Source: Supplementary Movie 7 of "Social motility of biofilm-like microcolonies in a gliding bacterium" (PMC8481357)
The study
The authors grow F. johnsoniae, a rod-shaped soil bacterium without flagella or pili, in small drops of medium under fluorinated oil on glass. They film how the cells behave over hours and test the effect of mutations and of CCCP, a chemical that collapses the proton motive force that powers gliding.

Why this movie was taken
It is the no-CCCP film of the mutant fjoh_0352, which carries a transposon in a wzz homolog predicted to act in making the O-antigen of lipopolysaccharide. It is paired with a later film (15-22 h) of this mutant with CCCP. Here 2 μl at about 10^7 CFU/ml was placed in the spot at 0 h, at room temperature. Single bright-field panel, 6× magnification, no stain or fluorescent marker. The whole drop is in view; the spot is 2 mm in diameter. Frames are 5 min apart, from 6 to 12 h after inoculation; no clock or scale bar is printed. The paper does not explain the dark area near the centre.

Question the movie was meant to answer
Without CCCP, how do the mutant cells arrange themselves and move in the drop, and does this change over time?

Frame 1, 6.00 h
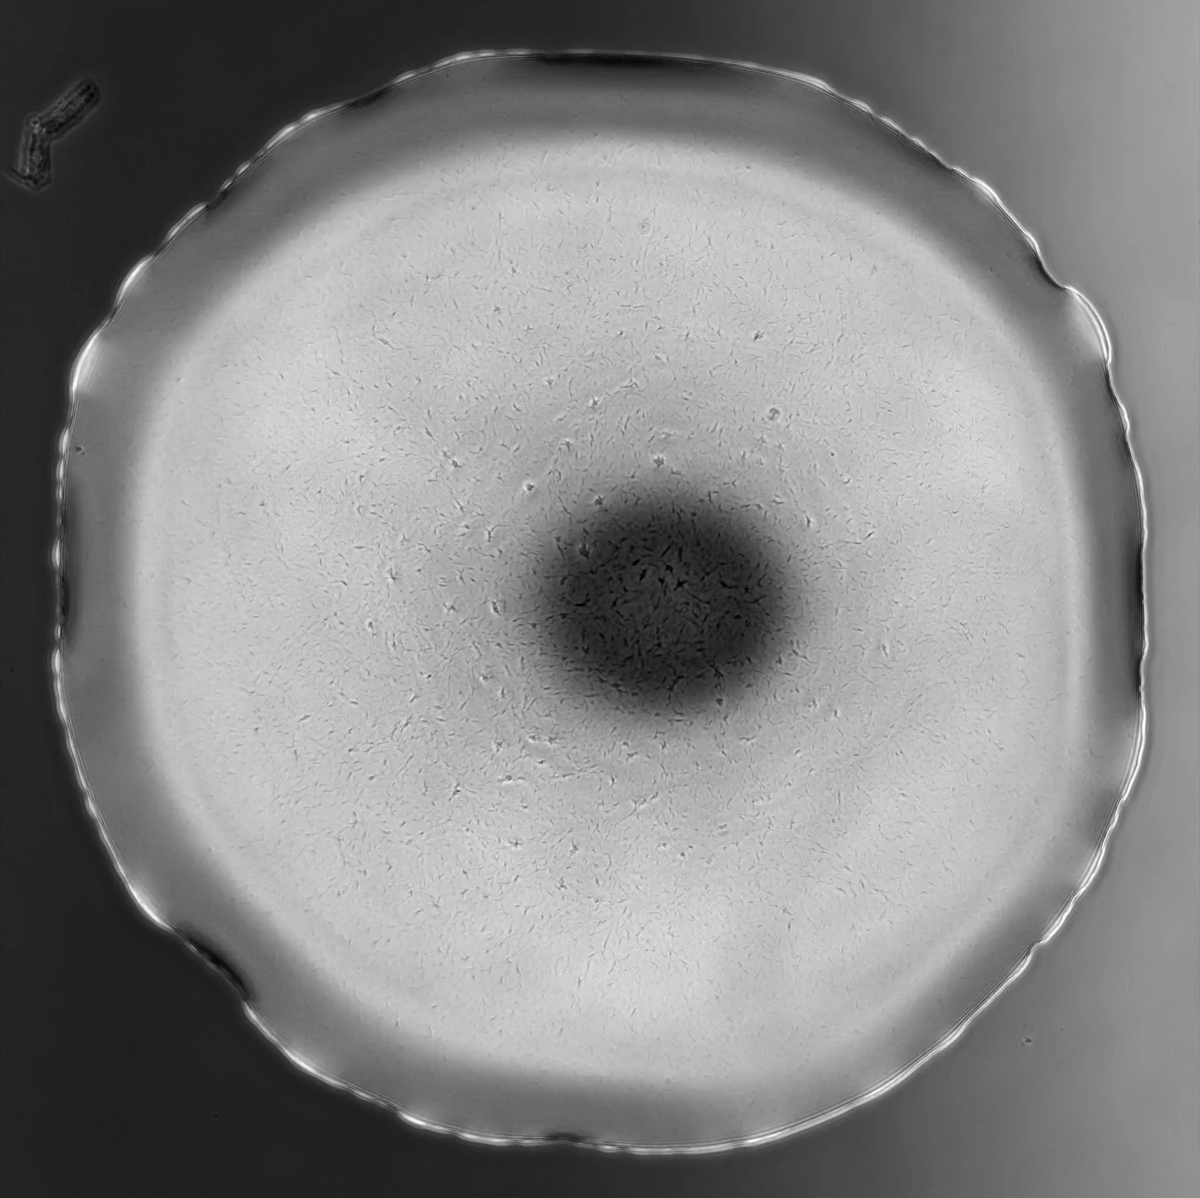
The rods in this drop are *Flavobacterium johnsoniae*, a soil bacterium that crawls over surfaces without flagella or pili. From other work, proton flow across the inner membrane drives a motor built from GldL and GldM, which moves adhesins such as SprB along the cell surface. When an adhesin grips glass or a neighbour, the cell is pulled forward, so the same machinery handles both travel and contact. This mutant has a disrupted wzz homolog. Wzz proteins usually set O-antigen chain length, so its outer coat may be altered, which could change how cells stick to glass and to each other. With no CCCP present, the motor should have its power source, and the film asks how these cells arrange themselves and move.

At 6 h the population is still dispersed. Most rods lie singly or in short, loosely touching groups, pointing in many directions, with only a few small clumps around the middle and no large compact aggregates. Cells look sparser toward the rim, though the curved drop edge may hide some. Rods are visible inside the dark central area too, so it is not simply a solid cell mass; it is probably at least partly optical. One frame cannot show whether any cell is gliding, drifting or dividing.

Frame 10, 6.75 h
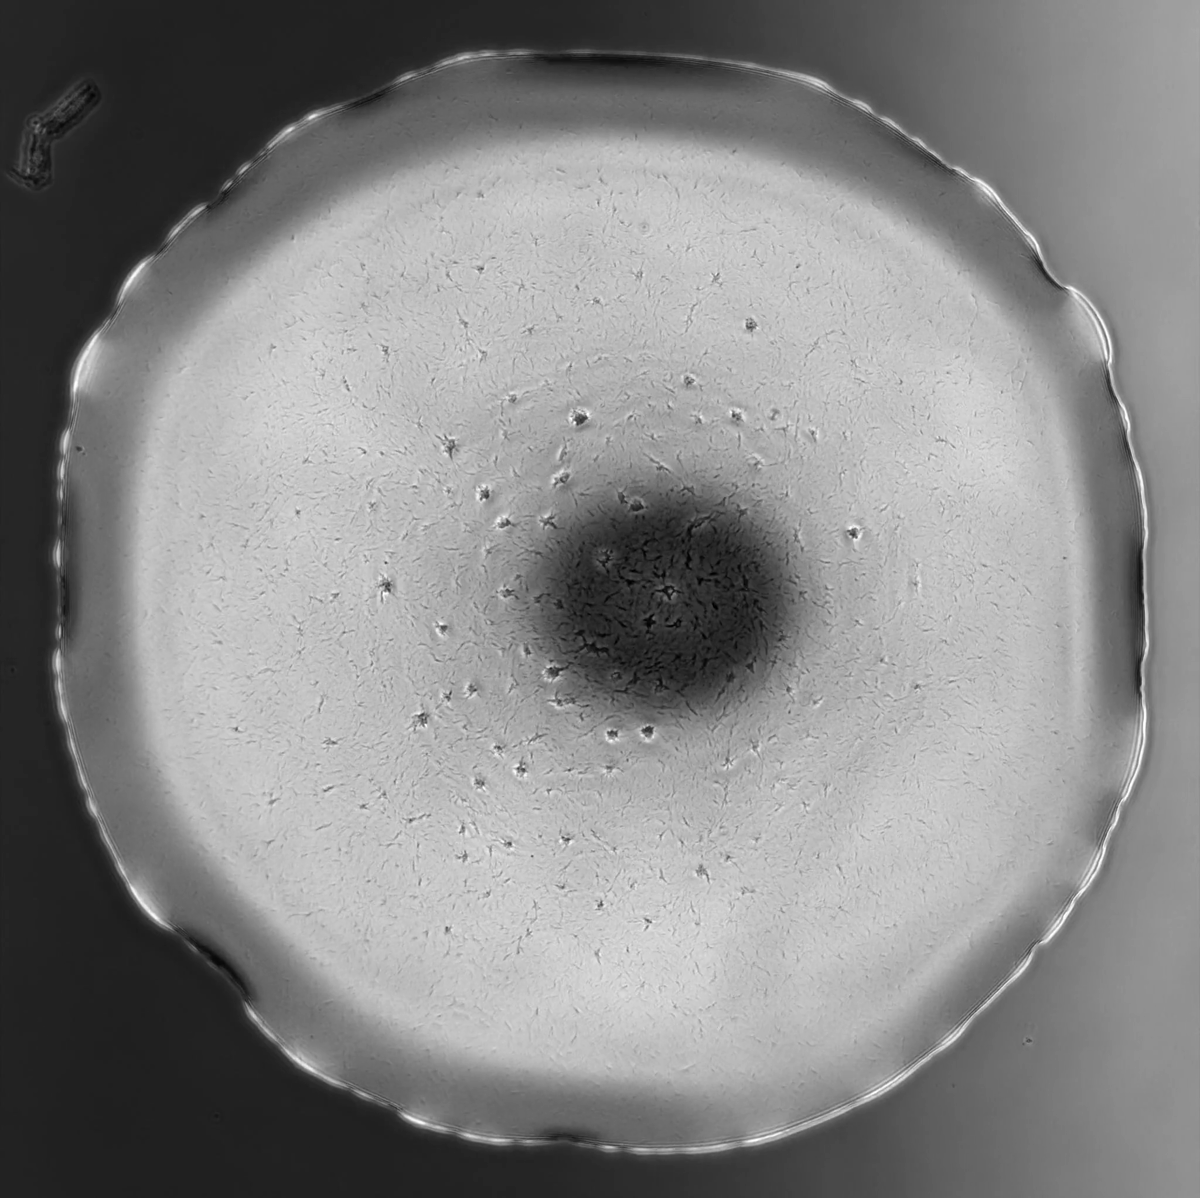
The mutant cells are beginning to aggregate. The loose groups of 6 h give way to dozens of compact clusters, faintly at first and clearly from about 6.5 h. Many look star-shaped, with rods projecting from a dense core, as expected if cells arrive from the sides and stick. Doubling alone is unlikely to build so many dense cores in 45 minutes, so cells are probably gliding into one another and being held by surface adhesins or secreted polysaccharide, although drift or settling could also bring them together. The altered O-antigen has evidently not prevented cell-to-cell sticking.

Clusters are most common around the middle of the drop, where cells also looked denser, so encounters may be more frequent there. Many cells remain dispersed between clusters, leaving a supply for further growth. The dispersed dashes are typically about 11 µm long, so most are probably single rods or a few rods end to end, and only a minority reach 20 µm.

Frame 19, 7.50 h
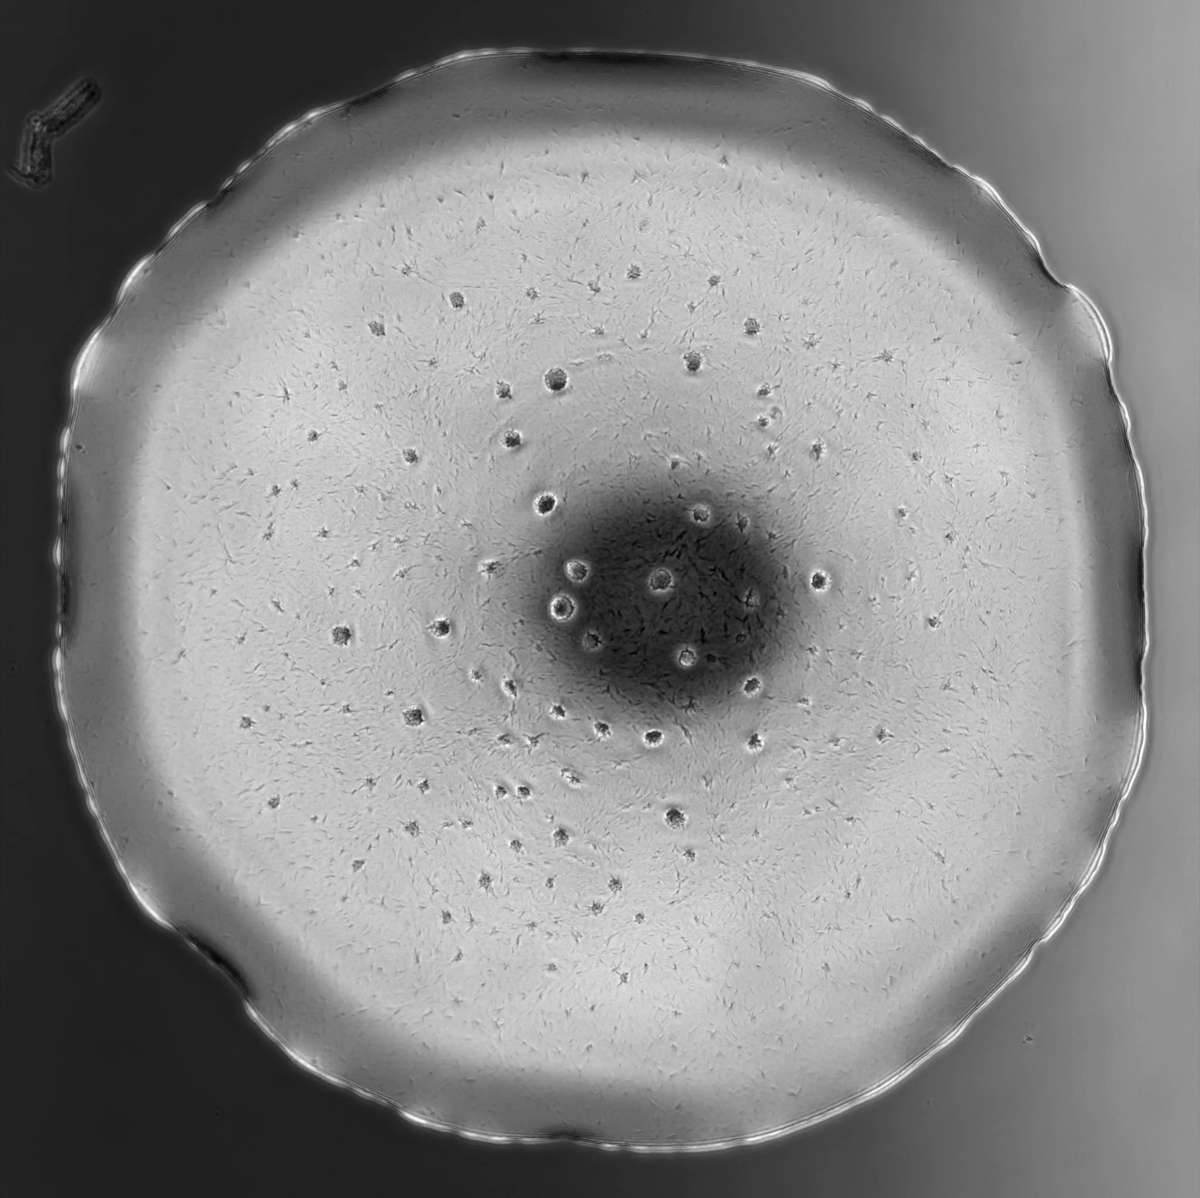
The mutant's cells are now gathering into compact, rounded microcolonies. The ragged stars near the middle have become smoother, some reaching about 40 µm across, with strong halos suggesting they are thick and rise off the glass. Stars appear later and farther out, so aggregation seems to start where cells are densest and spread outward, with the outer clusters still at an earlier stage.

Clusters probably grow both by capturing passing rods and by merging: beside the dark centre an elongated double mass at 7.17 h is followed by a round one at 7.25 h, though five-minute gaps leave identities uncertain. Some clusters stay nearly in place, while others appear to shift by about a cluster width or more in varied directions, which argues against a single bulk flow. Gliding cells on the cluster surface may be pulling against the glass, but local currents remain possible. Many rods still lie between clusters, so recruitment is far from complete.

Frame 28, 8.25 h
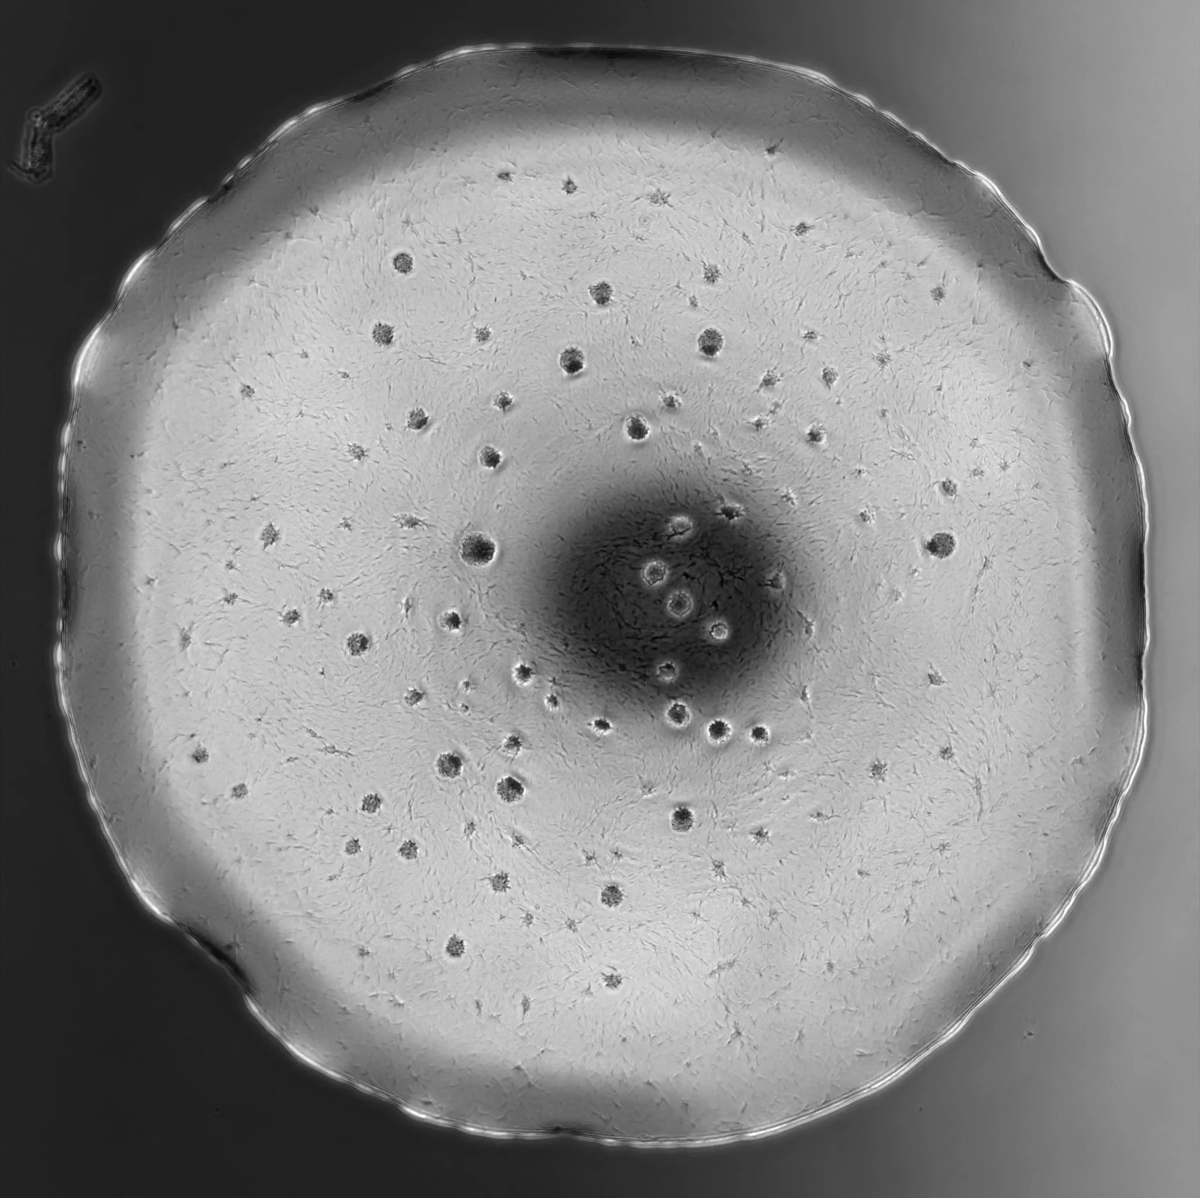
The microcolonies are now coarsening: neighbouring clusters fuse into fewer, larger bodies near the middle while new ones keep forming farther out. Two microcolonies side by side at the edge of the dark centre at 8.00 h form a dumbbell by 8.08 h and a single mass by 8.17 h. That mass, already touching a small star, is by 8.25 h one microcolony about 60 µm across, clearly larger than those at 7.5 h. Rounding within about five minutes is too fast for division, so the cells probably rearrange while staying attached.

The microcolonies also travel. One skirts the edge of the dark centre for more than 200 µm over the interval, the newly fused one moves outward by about 125 µm in its last ten minutes, and another below the centre barely shifts. That supports locally generated motion; in other work such motile balls, called zorbs, have a polysaccharide core and move by base cells attached to the surface at one pole (PMC10936215). Uneven currents are not excluded here.

Toward the rim, small stars now appear where cells had been dispersed, and some outer clusters have rounded, extending the outward spread of aggregation. Abundant rods remain between them, so merging and recruitment can both continue.

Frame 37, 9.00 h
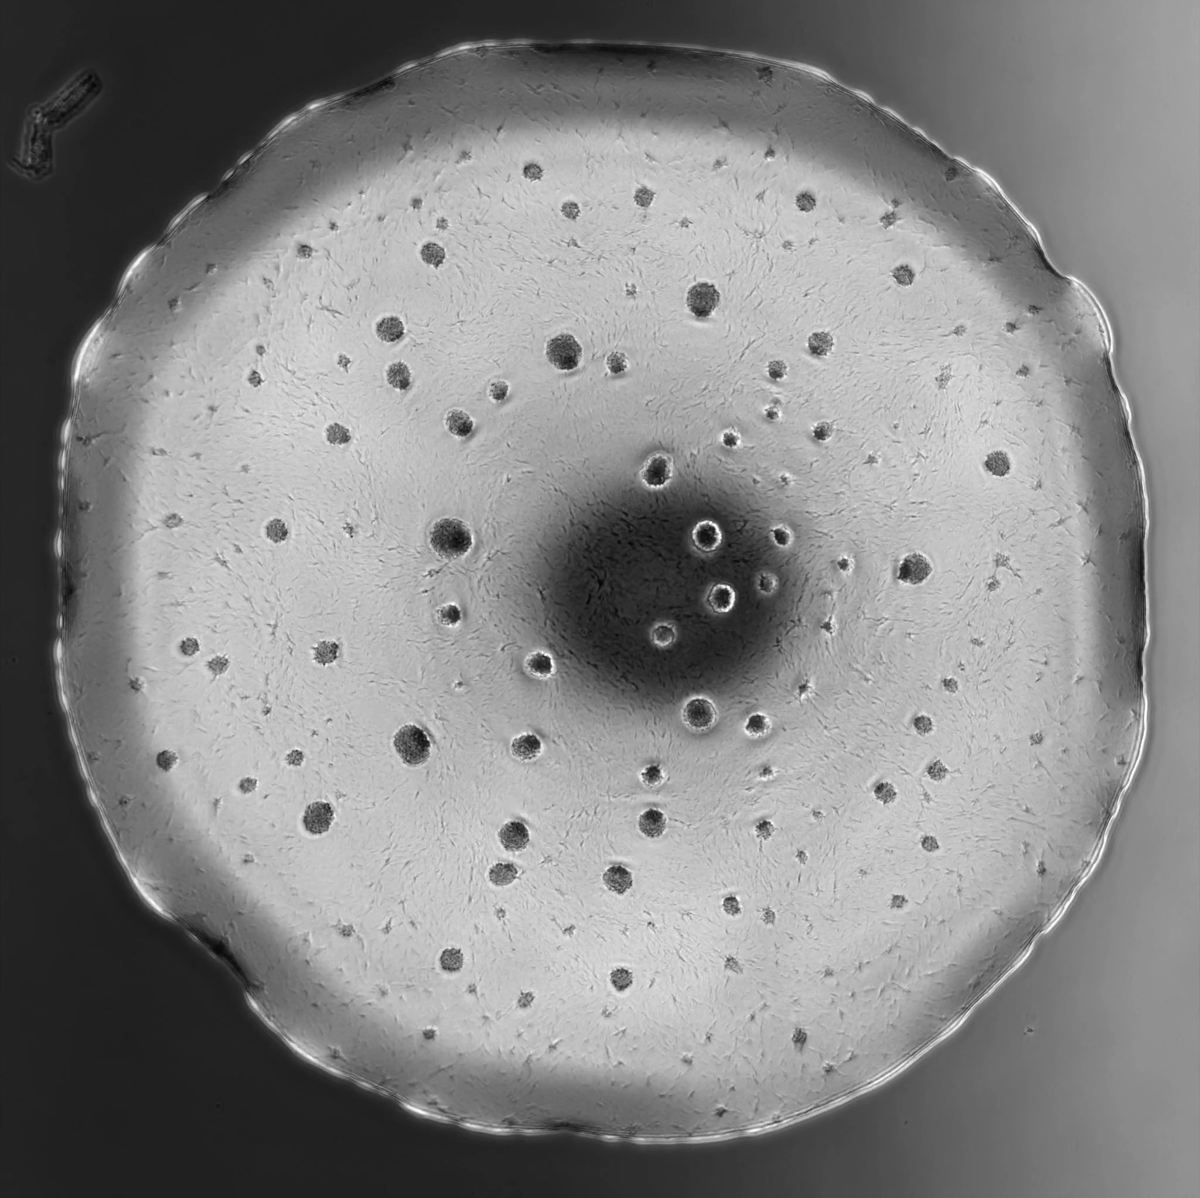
Fusion now dominates around the middle of the drop, while new microcolonies are still being made toward the rim. Below and to the side of the dark centre, two neighbours still separate at 8.92 h are replaced by 9.00 h by one rounded body about 70 µm across, and two close pairs inside the dark area likewise become single bodies. This repeats the rapid rounding seen earlier, so it probably reflects a general ability of the cells to slide past one another while adhering. The largest body beside the centre grows from roughly 60 to 70 µm, in part by taking in a small cluster it touches at 8.42 h and has absorbed by 8.50 h.

That large body ends only about 50 µm from where it began, but it has not stayed put: it runs about 145 µm outward by 8.50 h, then returns most of the way, so its direction of pull probably reverses. Smaller ones move far enough to meet. Farther out, former stars have compacted and fresh ones appear in the shaded margin, so the aggregation front has nearly reached the edge. Rods remain between microcolonies, and none visibly disperses, so attachment still outweighs release.

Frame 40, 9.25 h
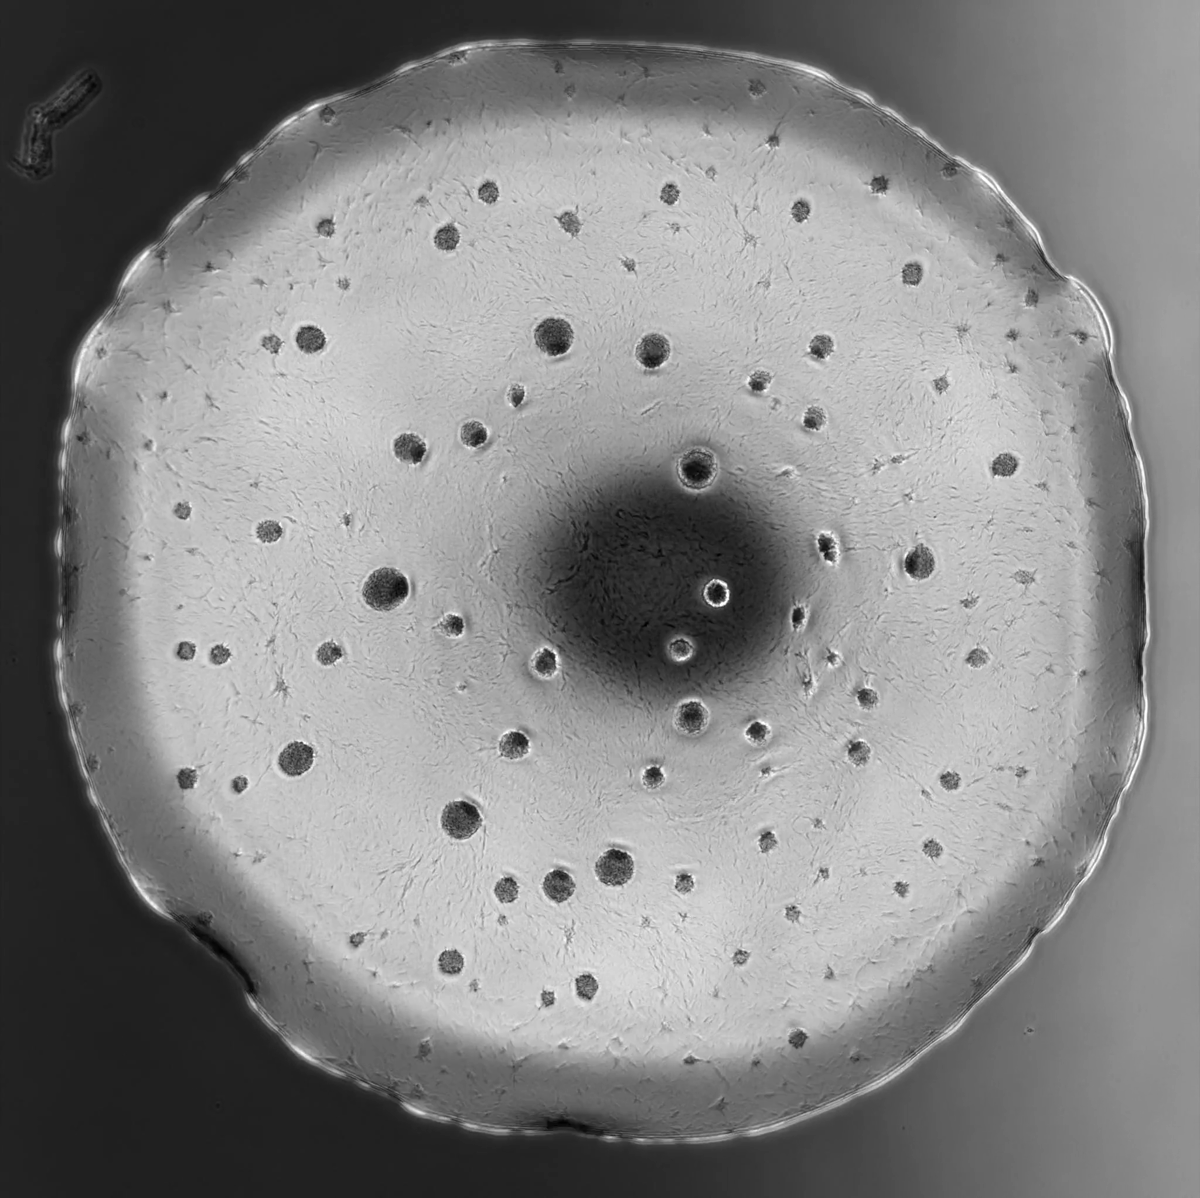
The microcolonies are still coarsening through collisions. At least four pairs have fused around the middle within 15 minutes. At the edge of the dark centre, two bodies meet by 9.17 h with their boundary still visible, and by 9.25 h they are one round mass about 70 µm across. Contact and rounding thus fit within roughly five to ten minutes, consistent with attached cells sliding past each other.

Fusion depends on the microcolonies travelling. The largest body beside the centre moves outward again by about 145 µm, matching the pace of its earlier outward run. Below it, one neighbour heads toward the rim while another moves nearly the opposite way, which further weakens a single bulk current. About 10 µm per minute is far below the average of 1.7 µm per second reported for single gliding cells on glass (PMC8986121), so rods at the base probably pull in competing directions.

Small stars persist in the margin, and abundant rods remain between microcolonies.

